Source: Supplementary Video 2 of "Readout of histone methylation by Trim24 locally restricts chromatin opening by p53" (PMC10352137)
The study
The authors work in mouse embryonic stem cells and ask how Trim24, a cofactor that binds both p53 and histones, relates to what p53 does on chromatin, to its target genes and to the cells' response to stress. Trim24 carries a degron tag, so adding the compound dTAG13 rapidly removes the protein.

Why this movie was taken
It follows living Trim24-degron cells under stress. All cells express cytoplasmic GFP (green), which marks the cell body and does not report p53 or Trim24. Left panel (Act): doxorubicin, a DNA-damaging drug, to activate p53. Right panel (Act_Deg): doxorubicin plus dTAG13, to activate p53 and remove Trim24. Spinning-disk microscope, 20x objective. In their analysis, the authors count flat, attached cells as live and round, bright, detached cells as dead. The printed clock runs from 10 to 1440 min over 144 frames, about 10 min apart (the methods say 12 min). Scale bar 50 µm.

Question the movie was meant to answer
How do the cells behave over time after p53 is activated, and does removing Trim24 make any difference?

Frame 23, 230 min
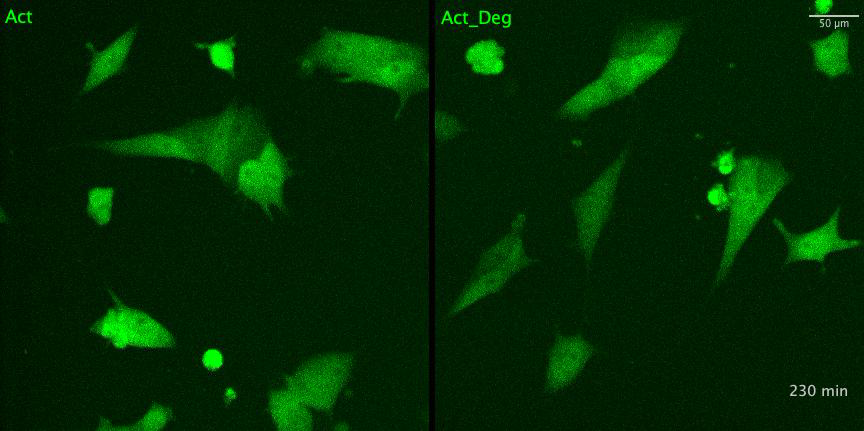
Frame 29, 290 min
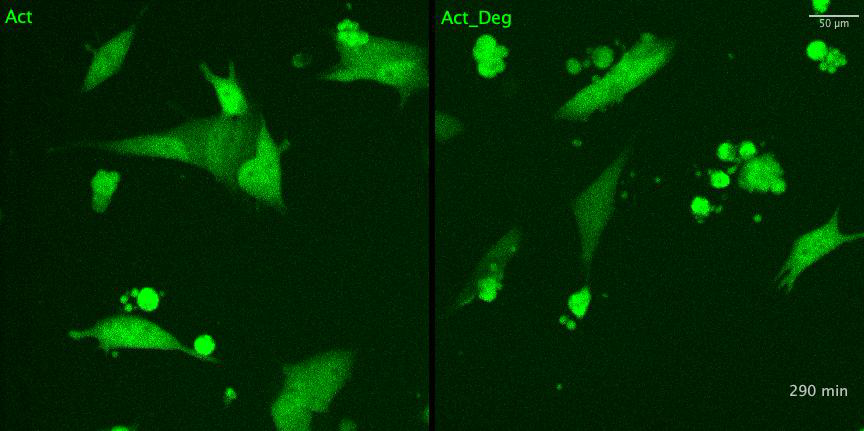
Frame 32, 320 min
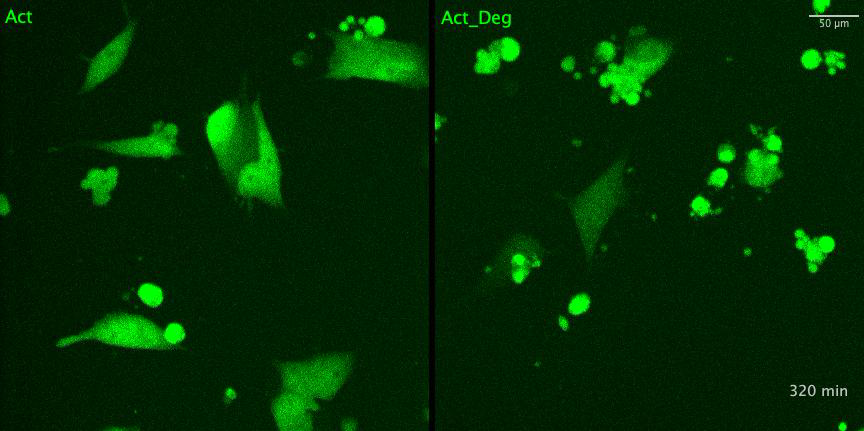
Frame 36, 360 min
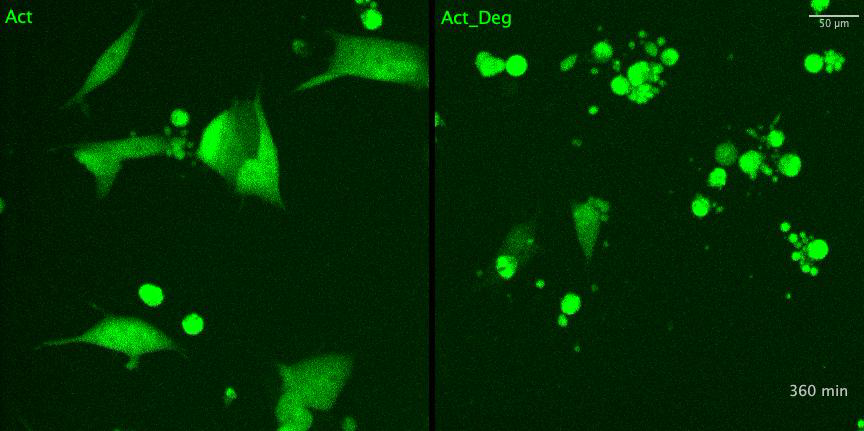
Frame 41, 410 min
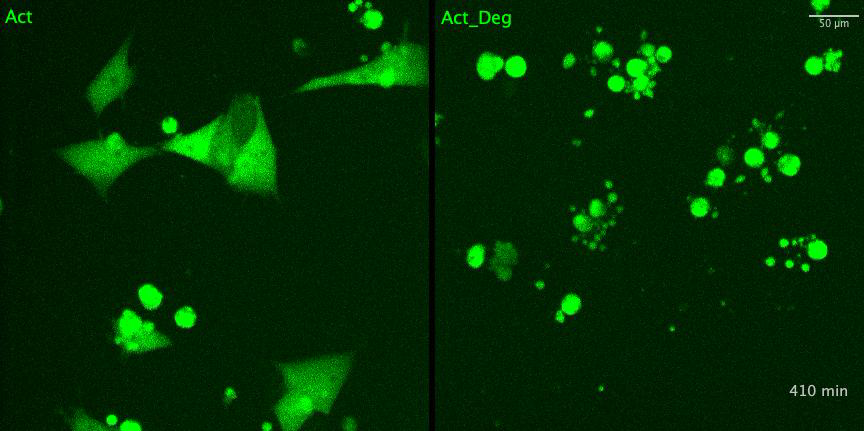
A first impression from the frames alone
Same delay before the first death, then a mixture in Act: an early wave overlapping Act_Deg, a gap, and a late group. Seen: the first spread cell collapses at almost the same time in both panels (by 200 min in Act_Deg, 210-230 min in Act). Act then keeps losing cells by blebbing at about 280, 320, 390-460, 540 and 620 min, overlapping the Act_Deg wave (200-410 min). From about 630 to 800 min there is no clear new blebbing collapse of an attached cell, and the late losses follow at about 840-1140 min. Inference: removing Trim24 may not shorten the path from damage to first death. It may instead raise the fraction of cells that take the early route, so Act would be two subpopulations rather than one delayed population. This is a different claim from 'Trim24 loss speeds death' and predicts a biphasic survival curve. Fields are small, and the gap could be chance or reflect few cells left at risk.

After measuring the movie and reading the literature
No proven pause between two death waves
In this one pair of fields, DNA-damaged stem cells that keep Trim24 die over a much longer period than cells that lose it, but the apparent pause between an early and a late group is probably not empty, and there are too few cells to tell one group from two.

The question is whether cells that keep Trim24 just die over a longer time after doxorubicin, or whether they are two groups, one dying as early as Trim24-less cells and one much later. The deciding test, single-cell death times from many fields, cannot be run: only one field per condition is published, and my model test would detect a true gap in only 5% of simulated samples of this size. I therefore cannot tell one group from two.

What is seen: without Trim24, 12 scored cells die between 190 and 400 min. With Trim24, the first attached cell blebs at 220 min and 17 scored deaths run to 1130 min. By 410 min, 12 of 12 and 5 of 17 had died (my first draft gave 6 of 19, a counting error). No splice or background jump explains this.

The quiet interval is weaker than it looked. A border cell collapses at 650 min (probable), and the pale colony cell disappears at 680 min (likely). The gap is then 140 min, not 200. Among late deaths, uniform timing gives such a gap with P=0.35 (strict list, 200 min) or 0.63 (with both events). BIC weakly prefers one population.

The shared delay is also not established. First deaths differ by 30 min, but shuffled labels give as small a difference half the time, and the 10th-percentile difference has an interval of -32 to 220 min. In the paper, the two curves rise together and peak at about 3.5 and 4.3 h, with no difference at 1-3 h and a large one at 4-6 h; yet cellular ATP is already lower without Trim24 at 4 h. Onset may thus be similar or slightly earlier.

The source paper reports that Trim24-containing cells persist twice as long and plots the averages, where the Act curve has a slow tail but no pause. It also shows, in p53-null cells, that the viability effect needs p53; this movie cannot test the cause. Supplementary Video 1 lacks doxorubicin and cannot test the gap.

Some late cells round smoothly by eye, but two measurements did not separate death forms.

The nearest two-wave result that I opened is cisplatin plus TRAIL in HCT116 cells; p53 timing as a splitter of fates has been modelled. What is left as new is only an undecided idea. In this field Trim24 goes with a longer spread of deaths, which the paper already reports.

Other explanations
1. Two subpopulations in Act (about 15%). For: gap of 140-200 min, slow tail, and some late cells round into smooth spheres by eye. Against: the gap is probably not empty; gap size ordinary; BIC against, but with 5% power; two measurements of death form did not separate early from late.

2. Slowing of the whole path, including a somewhat later onset (about 20%). For: ATP difference at 4 h and later Act peak in the paper; "persisted for twice as long". Against: matching mean times about a fixed delay needs a 3.2-3.7-fold stretch, under which first deaths within 30 min occur in 13-23% of simulations. Not decisive.

3. Local effect of colony contact (about 5% as main cause; may overlap with 1 and 2). Late survivors sit in one colony and one lower-left cluster, partly of cells that came in from outside. Not testable in one field.

4. Splicing, focus or drift: none found.

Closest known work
PMC10352137 (source; opened as above): same movie; the difference in decline is reported and plotted. Left over: single-cell death times for one field, and the undecided mixture idea.

PMC6733436 (opened, passages): nearest for two waves. HCT116 cells given cisplatin plus TRAIL show two peaks of death times in single-cell time-lapse. Same: two-peaked death timing. Differs: two stimuli, tumour cells, no Trim24.

PMC5556027 (opened, passages): model in which early p53 activation kills and late activation spares. Same: p53 timing can split a population. Differs: model of cisplatin-treated tumour cells.

Abstract openings only: PMC7062090 and PMC4461398 (cell-to-cell variability and fractional killing), PMC6685966 (rapid and delayed death in fly oogenesis, at different stages).

Two Trim24 searches gave no closer paper.

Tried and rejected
Fragment counts around deaths (changes from -5.9 to +10.4) and largest-body radius with small-body counts did not separate early from late deaths; debris and merged neighbours confound both. A change in death form stays an impression.

The segmented live-area curve has a floor of about 9 from corpses and cannot time a gap.

A body at frame 49 (490 min) beside the colony may be a death; adding it does not change the result. A body at frame 69 is probably a carried corpse. Edge deaths at the bottom near frame 40 and initially lobed, unattached cells were left out.

Shifting each onset by up to 20 min keeps the largest gap at 166-211 min (strict) or 113-159 min (full).

